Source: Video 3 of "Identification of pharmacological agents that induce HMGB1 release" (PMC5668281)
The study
The authors build a fluorescence assay in human osteosarcoma U2OS cells to find drugs that make the protein HMGB1 leave the nucleus. The cells stably express HMGB1 fused to a streptavidin-binding peptide and GFP (HMGB1-SBP-GFP), together with a "hook", streptavidin carrying three nuclear localization sequences. The hook is designed to hold the reporter; added biotin competes for streptavidin and unlinks the two.

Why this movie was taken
The text cites Videos 3 and 4 together, with a supplementary figure, where it considers mitosis, a physiological state, and the role of biotin. They are probably a pair with and without biotin, but the available text does not say which condition this file shows. No drug treatment is mentioned for the pair. Fluorescence videomicroscopy of living cells, a single panel; green is HMGB1-SBP-GFP, and the hook is not shown. Frame interval, total duration and scale are not given, and no clock or scale bar is visible in the first and last frames.

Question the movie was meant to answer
Where in the cell is the HMGB1 reporter before, during and after mitosis?

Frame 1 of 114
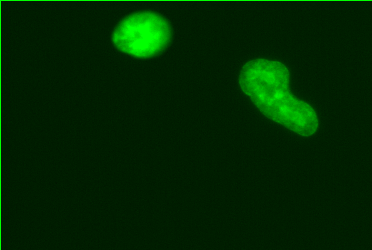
Two U2OS osteosarcoma cells are holding essentially all their visible HMGB1 reporter inside the nucleus, so only the nuclei show and the cytoplasm around them stays at background. HMGB1 is a small, abundant protein that bends DNA; from other work, it exchanges on chromatin within a fraction of a second in U2OS nuclei (PMC9110345), so its steady nuclear address depends on import signals and an intact envelope as well as on DNA. Here the streptavidin-NLS hook, which is not imaged, should add a further tether unless biotin has unlinked it, and a nuclear signal alone cannot tell us which condition this is.

Both cells look to be in interphase: the reporter fills smooth-edged nuclei with uneven texture, probably following chromatin density. The denser patches could be compact chromatin or nucleoli, since GFP-HMGB1 also occupies nucleoli in U2OS (PMC9110345); without a marker they cannot be told apart. One nucleus is compact, oval and brighter, yet its total signal is no higher than its neighbour's as displayed, so it is probably thicker or rounding up rather than expressing more reporter; clipping at its centre hides a small part. Its blurred rim suggests it lies partly out of focus. The other is long, bent and lobed, a shape common in this aneuploid tumour line, and not evidence of division.

Mitosis will test this confinement: once the envelope breaks down, does HMGB1 stay with the condensed chromosomes or spread through the cell, and does it return to the daughter nuclei?

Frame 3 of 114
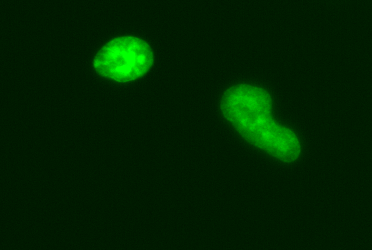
Both cells are still in interphase and still confine the HMGB1 reporter to their nuclei, with no detectable signal in the cytoplasm. The two nuclei shift together by the same amount and keep their shapes and spacing, so this is the field moving, not the cells migrating.

The compact nucleus now comes into sharper focus while the lobed one softens slightly, so their apparent texture changes are mostly optical. That supports the earlier reading of the blurred rim as defocus and gives no support to rounding up, since the nucleus keeps its size and oval outline. Inside it, the reporter forms a coarse network of dense and sparse regions with one rounded, brighter patch near the edge, probably following compact chromatin, although reporter enriched in a nuclear body is also possible without a DNA or nucleolar marker. The smooth border and lack of distinct chromosome threads give no clear sign of prophase, and the envelope appears to be holding its contents.

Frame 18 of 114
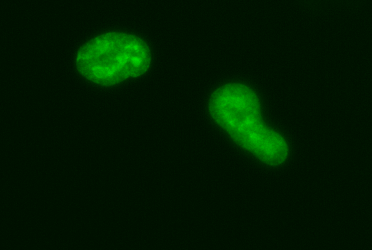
The compact nucleus is probably flattening, likely because its cell is spreading and pressing it against the substrate. Its projected area grows by about 40%, mostly by frame 11, then levels off, while its HMGB1 signal dims and its dense patches separate into a more open network. The total signal over the nucleus stays within about 5%, so the same reporter is being spread through a wider, thinner body rather than lost. True swelling, as in early G1 growth, is also possible because height is not visible. Export is unlikely, as the total holds and no cytoplasmic signal appears; bleaching adds little, and most of the lobed nucleus's slight dimming comes with the falling background.

This favours thickness as the main reason for the compact nucleus's initial brightness, and flattening runs opposite to mitotic rounding. A notch then deepens on the side facing its neighbour, probably an envelope fold or local cytoskeletal pressure; it does not show division. The rounded bright body persists, suggesting a stable structure. The lobed nucleus keeps its waist, and both cells still hold HMGB1 inside.

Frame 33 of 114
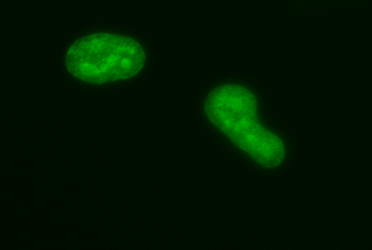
The compact nucleus is being reshaped without further spreading: it lengthens by several percent along its long axis and narrows by a similar amount, so its projected area stays nearly constant. Its notch relaxes early, mostly by frame 21, leaving only a slight indentation. A reversible dent fits a soft lamina yielding to changing cytoskeletal force and argues against a fixed fold or the start of division. This nucleus also moves away from its neighbour, further than the shared drift explains, with its far end advancing most. Its cell is probably pulling or elongating that way, but the cell body is invisible here.

The rounded HMGB1-rich body stays discrete while losing some contrast, and the surrounding chromatin network keeps its layout, so there is no sign of condensation. The modest dimming in both nuclei could be bleaching or focus; without detectable cytoplasmic signal, it is not evidence of release. The lobed nucleus is otherwise unchanged, and both cells remain in interphase with HMGB1 confined.

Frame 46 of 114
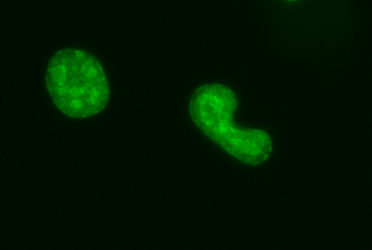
The cell with the compact nucleus is probably repolarising or turning, and its nucleus turns with it. After staying nearly unchanged to frame 42, this nucleus indents deeply by frame 44. By frame 46 it has lost the notch, become broader and rotated roughly 60–70°. The rounded HMGB1-rich body and a larger patch turn in the same direction, so the interior rotates with the shell. Cytoskeletal forces acting through envelope linkages could supply the torque, although cytoskeleton and cell body are invisible. The speed is probably not a true acceleration: step-to-step change jumps several-fold after frame 42, the background steps up, and the paired Video 4 jumps at the same frame, so the recording probably paused or moved to a longer interval there.

The lobed nucleus bends more sharply at its waist without splitting. Both remain bounded, without distinct chromosomes, so this is interphase deformation with HMGB1 retained, not mitosis. Several discrete, rounded bright bodies, one with a bright rim, could be nucleoli.

A third cell enters at the upper edge. Its faint signal spreads far beyond any nucleus, in the outline of a cell body, whereas the glow around the two main nuclei fades close to their rims. It therefore probably carries some HMGB1 reporter in its cytoplasm, unlike them.

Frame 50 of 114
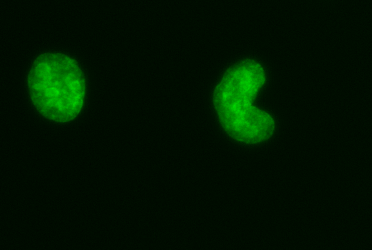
The two cells are probably migrating apart, each reshaping its nucleus as it goes. The gap between the nuclei widens by about a fifth, and by frame 50 they are moving in opposite directions, which shared drift cannot explain. The lobed nucleus turns by roughly a third of a right angle, mostly after frame 48, and closes into a C as its lobes fold toward each other around a sharp cleft. Its waist thickens rather than pinching, so this is bending of a soft nucleus, probably by actomyosin or microtubule forces, and not fission.

The compact nucleus shrinks in projected area by about 7%, chiefly between frames 48 and 49, and its HMGB1 signal brightens slightly. This partly reverses its earlier flattening, so it is probably thickening. Early mitotic rounding is possible, but the bright bodies persist and no chromosomes resolve.

The third cell's bright, sharply bounded nucleus comes into view and leaves by frame 50. A dim cell-shaped field surrounds it, reaching well beyond the glow of a nucleus, at roughly a twentieth of the nuclear brightness. This neighbour probably holds most of its HMGB1 in the nucleus and a little in the cytoplasm; the two main cells show no such field.

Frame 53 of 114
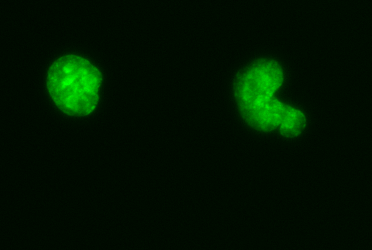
The lobed nucleus is being squeezed locally: it develops a rounded knob at one end, joined to the main body by a broad neck. Its outer edge first creases at frame 51, the knob stands out by frame 52, and by frame 53 the knob is smaller and set off by a sharp cleft. The crease beside the opposite lobe has meanwhile relaxed. Cytoskeletal bands probably indent a compliant lamina at shifting sites, although twisting or folding of the lobe could look similar. The knob keeps granular HMGB1 signal, so it probably contains chromatin. It has not detached, and without bright, condensed fragments apoptosis is unlikely.

The compact nucleus turns and rounds up, shrinking in projected area by roughly 15% while its HMGB1-rich patches brighten. This extends the probable thickening; early mitotic rounding remains possible, but the notch reappears and no chromosomes resolve.

Despite these deformations, neither cell shows detectable cytoplasmic HMGB1, which argues against major envelope rupture. The nuclei mostly shift together, so their separation has not clearly continued.

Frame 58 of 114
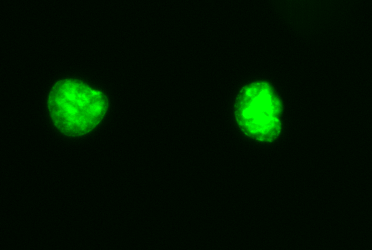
The lobed nucleus is folding into a compact body, probably because its cell is rounding or losing tension that kept the nucleus flat. Its knob narrows at frame 54 and is gone by 55 with no fragment left behind, so it was probably drawn back or folded under rather than pinched off. The lobes then close around the cleft, and projected area falls by roughly a third while HMGB1 signal climbs, strongly by frames 57–58. Its total signal changes little, so overlapping lobes and greater thickness can explain this. Chromatin compaction before mitosis could contribute, but the bright centre is saturated, hiding any chromosome threads, and the outline is still bounded.

The compact nucleus indents, turns, shrinks and brightens to frame 57, then broadens and dims by 58. That reversal weakens the earlier suggestion that it was rounding for mitosis.

Both cells still keep HMGB1 nuclear. From frame 54 a faint, tapering cell outline returns at the upper edge without its nucleus in view, probably the neighbour with weak cytoplasmic HMGB1 seen earlier.

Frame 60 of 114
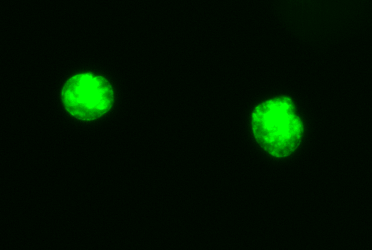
The compact nucleus is rounding up again, probably because its cell is rounding or losing the tension that flattens the nucleus. Most of the change comes between frames 59 and 60: projected area falls by about a fifth from frame 58, the outline becomes nearly circular apart from a small cleft, and the HMGB1 signal climbs until the centre saturates. The same reporter in a thicker nucleus would look like this. Mitotic entry is again possible; this nucleus has reversed such a contraction before, but saturation could hide condensing chromosomes.

The lobed nucleus turns and partly unfolds at frame 59, lengthening and dimming, then becomes broader and brighter by frame 60 with a shallower cleft. This reversibility favours folding and changing thickness over steady chromatin compaction, and its rim remains finely granular, without distinct chromosome threads. The two nuclei also move in partly opposite directions, so both cells are probably still motile.

Both envelopes appear to hold: HMGB1 stays sharply bounded, with no cytoplasmic signal, although the neighbour's dim cytoplasm beside them is detectable in the same frames.

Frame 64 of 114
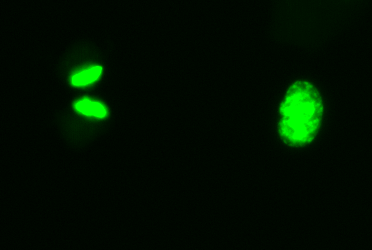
The compact-nucleus cell has entered mitosis and separated its chromosomes, with most of its HMGB1 staying on them. At frame 61 the reporter is still bounded; by 62 it marks an irregular, knobbly mass in a faint haze, so the envelope has probably broken down and the frame 60 rounding was probably mitotic entry. At 63 the mass is compact, perhaps a tilted metaphase plate, and by 64 two parallel plates mark late anaphase or early telophase.

A dim HMGB1 pool lies poleward of each plate, probably reporter freed into the cytoplasm. Together the pools carry about a tenth of the displayed chromosome signal, and because the chromosomes are saturated the true share is probably smaller, apart from any pool hidden over them. Import cannot hold HMGB1 there without an envelope, so DNA binding probably does. The hook could contribute, and biotin status remains unknown. From other work, a GFP-tagged plant HMGB1 also sits on metaphase chromosomes in living cells and comes off when they are fixed (PMC4535772).

The lobed nucleus stays in interphase; its cleft moves around the rim before shallowing, suggesting rotation.

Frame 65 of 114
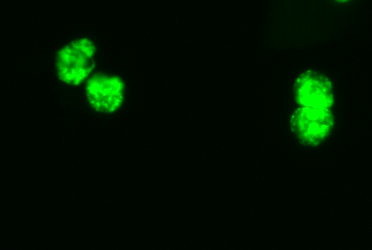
The divided cell has exited mitosis, and both daughters have packed HMGB1 into newly formed nuclei. Each smooth plate has opened into a rounded nucleus with roughly twice the projected area, a dimmer signal and a granular chromatin pattern, showing that the chromosomes have decondensed. The poleward HMGB1 pools have fallen to a barely detectable trace. Resealed envelopes and restarted import probably recovered the freed reporter, although cells flattening as they respread could also thin a cytoplasmic remnant. The hook's NLS could assist import if still bound. The daughters lie almost touching along a turned axis. One has a dim pocket edged by a thin HMGB1-bearing rim, probably an infolding or incompletely rounded chromatin.

The lobed nucleus is now sharply creased into two abutting lobes. Its granular chromatin and earlier waist favour refolding or overlap over division, since no condensed stage appears, but complete separation cannot be excluded from this view.

The neighbour's nucleus reappears at the upper edge inside a dim, sharp-cornered cell body. That confirms weak cytoplasmic HMGB1 signal in an interphase cell, at a level that would have been visible in the two main cells.

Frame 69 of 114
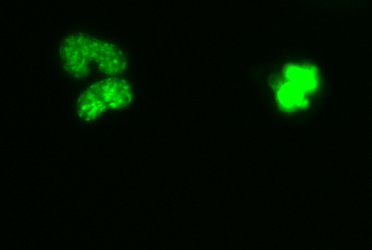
The cell with the lobed nucleus is probably entering mitosis. Its lobes are broadly joined at frame 67, so frame 65 showed folding rather than two separate nuclei. By frame 68 the nucleus has shortened and its HMGB1 signal has climbed. By 69 its granular, bounded outline has given way to a saturated, knobbly mass with a faint haze and a dim bulge to one side. The other cell looked similar at frame 62, which suggests condensed chromosomes after envelope breakdown, with most HMGB1 retained on them and some spreading into the cytoplasm. The rounded protrusions could also mean apoptotic fragmentation, and glare from saturation could add to the haze; orderly segregation would decide.

The daughter nuclei lengthen, widen and dim, mostly by frame 67, and then change mainly in shape and orientation. Flattening as the cells respread, probably with early G1 growth, would explain this. The dim pocket opens into a cleft, favouring incomplete rounding around a concave face. No cytoplasmic HMGB1 is detectable, so the new envelopes appear to hold it.

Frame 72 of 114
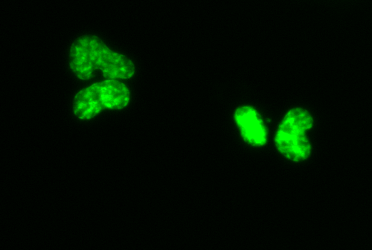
The second cell has completed mitosis, and its HMGB1 followed the same route as in the first division: mostly on chromosomes, then back into daughter nuclei. At frame 70 the reporter forms a rounded, saturated mass, and by 71 it marks two separated parallel plates, in late anaphase or early telophase. This orderly segregation rules against the apoptosis considered at frame 69. A faint HMGB1 crescent lies beside the round mass, as it did beside the knobbly mass before it, so the envelope was probably already gone. The round mass is wider than the later plates are long and may be prometaphase chromosomes or a metaphase plate seen nearly face-on.

At frame 71 a faint HMGB1 pool lies poleward of each plate, together no more than about a tenth of the displayed chromosome signal and probably reporter freed into the cytoplasm; by 72 both are near background, fitting renewed import or thinning as the cells respread. One daughter has broadened into a notched, granular nucleus, while its sister remains compact and saturated, either because it is decondensing later or is tilted and thicker. A tiny HMGB1-positive dot between them may be lagging chromatin or a micronucleus.

The earlier daughters now abut or overlap but keep HMGB1 nuclear.

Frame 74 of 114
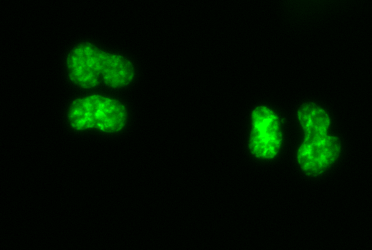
The second pair of daughters is expanding its nuclei into early G1, keeping HMGB1 inside. The sister that was compact and saturated at frame 72 shows chromatin texture at its margins by 73. By 74 it has grown by roughly a third, dimmed and become granular around a still-saturated core. It is now following the course its sister took earlier, through later decondensation, later flattening or both. That sister dims too, lengthening from a notched nucleus into two lobes joined by a broad waist. Its young lamina is probably yielding as the cell respreads, and the shape recalls its parent's. No cytoplasmic signal appears and each nucleus keeps its total signal, so the dimming is dilution through wider, thinner nuclei rather than release. In both families the sisters now carry totals within about a tenth of each other, so mitosis shared the reporter almost evenly, as expected if it travels with the chromosomes.

The tiny HMGB1-positive dot is lost at 73, perhaps out of focus or hidden by the nucleus, and returns at 74 as a faint crescent beside the slower daughter. A micronucleus is now more plausible, but unproven.

The older daughters draw apart, opening a clear gap, so they touched without fusing; the lower one turns and its sister's cleft narrows.

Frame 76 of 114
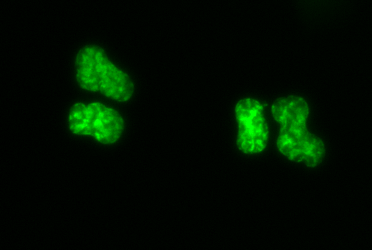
The younger daughters continue in early G1 with HMGB1 retained in the nucleus, while forces on their soft young envelopes keep remodelling them. In the slower sister the saturated core shrinks and granular chromatin emerges around it as a shallow waist forms. This fits continued decondensation and flattening with little change in projected area. The other sister thickens its waist, then by frame 76 develops a ragged, indented margin on its far lobe. Local cytoskeletal pressure or folding probably causes this; without bright, condensed fragments, apoptosis is unlikely.

The HMGB1-positive crescent now touches the slower nucleus's shoulder, so a bleb or tethered chromatin fragment is as plausible as a separate micronucleus.

Both younger nuclei move toward the older pair, and the gap between them narrows. The older nuclei do not share this shift, so these cells are probably migrating together. Among the older daughters, one nucleus nearly loses its cleft while its sister gains opposing notches, again reversible deformation. None shows detectable cytoplasmic HMGB1, which argues against major rupture.

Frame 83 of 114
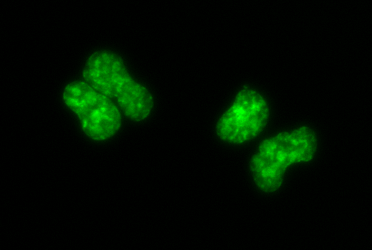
All four daughter cells remain in interphase with HMGB1 confined to the nucleus, while their nuclei spread, turn and change shape. In the slower younger daughter, the nucleus loses its shallow waist and broadens into a pear shape as its saturated core gives way to granular chromatin, fitting continued decondensation and flattening. Its sister pinches a knob at frame 77 that is gone by 78 without leaving a fragment, then bends into a boomerang with a shifting outline. Cytoskeletal forces are probably deforming a soft lamina or folding the lobe. These two nuclei stay close to frame 82, then separate slightly.

The tiny HMGB1-positive body travels with the slower nucleus, sitting just off its edge at frame 79 and near its tip by 83. This favours a micronucleus or tethered chromatin over passing debris, but does not distinguish them.

The older daughters draw together and align side by side, keeping a thin dark boundary. The upper nucleus lengthens by roughly a fifth and dims, probably through spreading, G1 growth or both; without cytoplasmic signal, this is not evidence of release.

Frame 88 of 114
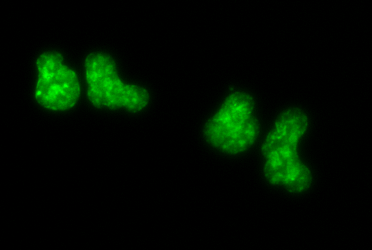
All four daughter cells remain in interphase with HMGB1 in the nucleus, and the older sisters are now separating, probably as one cell migrates. Its nucleus slides along its sister's flank at frame 84, keeps only a short contact by 85–86, then leaves a clear gap by 87–88, while the sister moves little. Its HMGB1-rich bodies turn with the outline, so the chromatin interior rotates with the shell. Its waist fills in by 87, then a new cleft cuts the side facing its sister. That sister creases sharply at 84, recovers, then bends into an L.

The slower younger daughter's nucleus loses its saturated core, becoming granular throughout, and indents from 87. The tiny HMGB1-positive body beside it stands clear of the rim by 87–88, strengthening the micronucleus reading, although a thin tether could be invisible. The other sister's transient end knob merges into a broad lobe.

Despite this bending, no cytoplasmic HMGB1 appears, so the young envelopes seem to yield without major rupture.

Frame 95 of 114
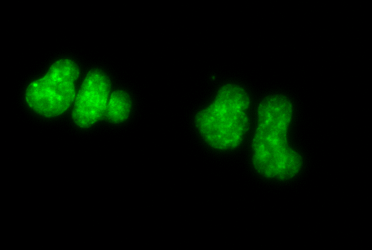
The older sisters are drawing back together, so the separation reported at frame 88 was temporary. Their gap closes to a thin dark line by frame 95 as the left nucleus turns clockwise, carrying its HMGB1-rich bodies with it. Its L-shaped sister folds tighter: the arm swings up from frame 90, the angle becomes a sharp cleft by 93, and by 95 the lobes nearly abut but still appear joined at the base. Cytoskeletal forces are probably bending a soft lamina. This is not division, since no condensed stage appears, and the parent compact nucleus also indented and recovered.

In the younger pair, one nucleus develops a shoulder, while the other pushes out a knob at 91–93, then absorbs it into a smoother boot shape.

The tiny HMGB1-positive body now stays well clear of its nucleus while still accompanying it. That makes an attached bleb unlikely and favours a micronucleus, although a fine tether could be invisible.

All four main nuclei keep HMGB1 inside, without detectable cytoplasmic leakage.

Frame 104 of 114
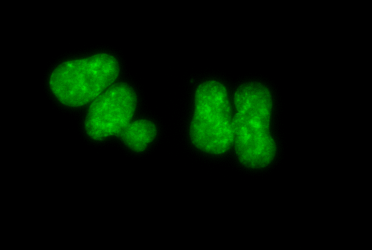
The older sisters are reshaping their nuclei again while keeping HMGB1 inside. The L-shaped nucleus unfolds: its small lobe swings outward and its cleft opens to show a broad HMGB1-filled bridge by frames 98–101. This confirms that the lobes had stayed joined. A new notch then dents the lobe's tip by 103. The other nucleus fills in its waist, becoming bean-shaped by 101, and the two now lie closely apposed. Shifting cytoskeletal forces on soft laminas remain the likely cause.

The younger pair closes its gap by 103 and comes to abut. One nucleus smooths its indented flank; the other's lower rim creases at 98–101, then rounds off as the boot straightens. From about frame 99 the two pairs move toward each other, which shared drift cannot explain, so the cells are probably migrating.

The tiny HMGB1-positive body fades after 99 while accompanying its nucleus. Defocus or bleaching could explain this; micronuclei in other cells often rupture, but leakage is unproven. No cytoplasmic HMGB1 is detectable.

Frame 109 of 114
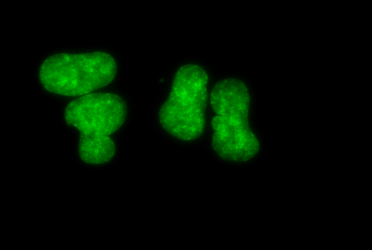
The younger sisters are separating again, probably because one cell is migrating faster than the other. The nucleus accompanied by the tiny HMGB1-positive body moves toward the older pair ahead of its sister, opening a continuous gap by frame 107. Its sister follows more slowly while the indentation on their facing sides sharpens into a cleft by 108–109, so direct pressing between the nuclei cannot be what maintains this dent; internal cytoskeletal force or a lamina fold fits better.

The tiny body keeps pace with its nucleus and looks sharper and brighter at 109. Defocus therefore explains much of its earlier fading better than bleaching or irreversible reporter loss, though rupture followed by repair is not excluded.

Among the older sisters, the two-lobed nucleus turns clockwise, swinging its small lobe beneath the main body; the lobe's notch smooths and its neck broadens, again arguing against fission. The neighbouring nucleus turns the same way and elongates, suggesting mechanical coupling or coordinated movement. All four nuclei retain HMGB1 without detectable cytoplasmic signal.

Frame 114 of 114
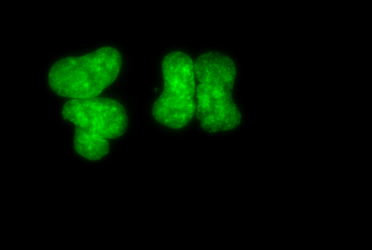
The younger sisters have come back together, so the separation at frame 109 was temporary. Between frames 109 and 110 the trailing nucleus moves furthest and catches up while the older pair hardly shifts, so its cell probably migrated, although a recording gap could exaggerate the speed. From 112 the two lie flank to flank with a thin dark boundary, and the trailing nucleus's cleft shallows, then sharpens again. The tiny HMGB1-positive body slides from its nucleus's shoulder to its waist, mostly by 111. This independent movement further favours a micronucleus over a tightly attached fragment.

Among the older sisters, the small lobe folds up against its main body with a broader junction, while the other nucleus bends and turns back.

The movie ends with HMGB1 confined to four interphase nuclei. Total nuclear signal has risen by roughly 40–60% in each family since frame 74, which fits reporter synthesis as the cells grow, though a change in illumination cannot be excluded; it argues against net loss. Across both divisions HMGB1 stayed mostly on chromosomes, with a faint released pool, and returned to daughter nuclei. Without biotin status, chromatin binding, import and hook cannot be separated.

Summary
In interphase, the two U2OS cells followed here confine HMGB1-SBP-GFP to the nucleus, where chromatin binding, import, an intact envelope and possibly the unseen hook could all contribute. Through frame 60, both nuclei fold, turn and change thickness without cytoplasmic HMGB1, probably as cytoskeletal forces deform a soft lamina. A neighbour at the edge, seen at frames 44–49 and again around 54–70, does show a weak cytoplasmic signal, so that level would have been visible in the main cells.

The compact-nucleus cell then divides. HMGB1 marks a condensed mass at frames 62–63 and two separated plates at 64, with a faint pool poleward of each. By 65 it fills two granular daughter nuclei. The lobed-nucleus cell repeats this route: condensed mass by 69–70, separated plates at 71, and daughter nuclei forming at 72. Sisters receive nearly equal reporter.

All four daughters keep HMGB1 nuclear to frame 114, while total nuclear signal rises by roughly 40–60%, through synthesis or changing illumination. Their nuclei bend, indent and recover, and sisters separate and meet again. Times are frame numbers only; the interval is unknown and probably lengthens, or the recording pauses, near frame 42, so the apparent speed-up there is not biological.

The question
The movie answers where HMGB1 is partly, and clearly in outline. Before mitosis it is nuclear (frames 1–60 in the first cell, 1–68 in the second). During mitosis most stays on chromosomes (62–64 and 69–71), with a faint pool outside them of about a tenth of the displayed chromosome signal or less, best seen at 64 and 71. Afterwards it returns to the daughter nuclei (65 and 72) and stays there to 114.

The early mitotic stages are poorly sampled, saturation prevents an exact bound fraction, and only two divisions appear. The paired Video 4 looks different: its interphase cells develop weak cytoplasmic signal, and its mitotic cells fill with bright reporter around the chromosomes. That contrast could reflect release from the hook by biotin, but neither available file description states its condition, cells vary, and the hook is not imaged.

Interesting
1. A tiny HMGB1-positive body appears between the second pair of daughters at frame 72 and accompanies one nucleus to 114. It is probably a micronucleus from a missegregated chromosome or fragment (moderate confidence). DNA, lamin and centromere labels, with z-stacks, would test this.

2. Nuclei become lobed repeatedly in both families, including daughters of the compact, oval nucleus, yet show no detectable leakage. Soft lamina under cytoskeletal force could explain this (deformation certain, cause uncertain). Measure lamin A/C, image actin and microtubules, perturb each separately, and add an NLS reporter for brief ruptures.

3. One neighbour holds some HMGB1 in its cytoplasm while the followed cells do not. It might express more reporter or less hook (signal clear, cause unknown). Imaging a labelled hook beside the reporter, with and without biotin, would show whether their ratio sets retention in interphase and mitosis.

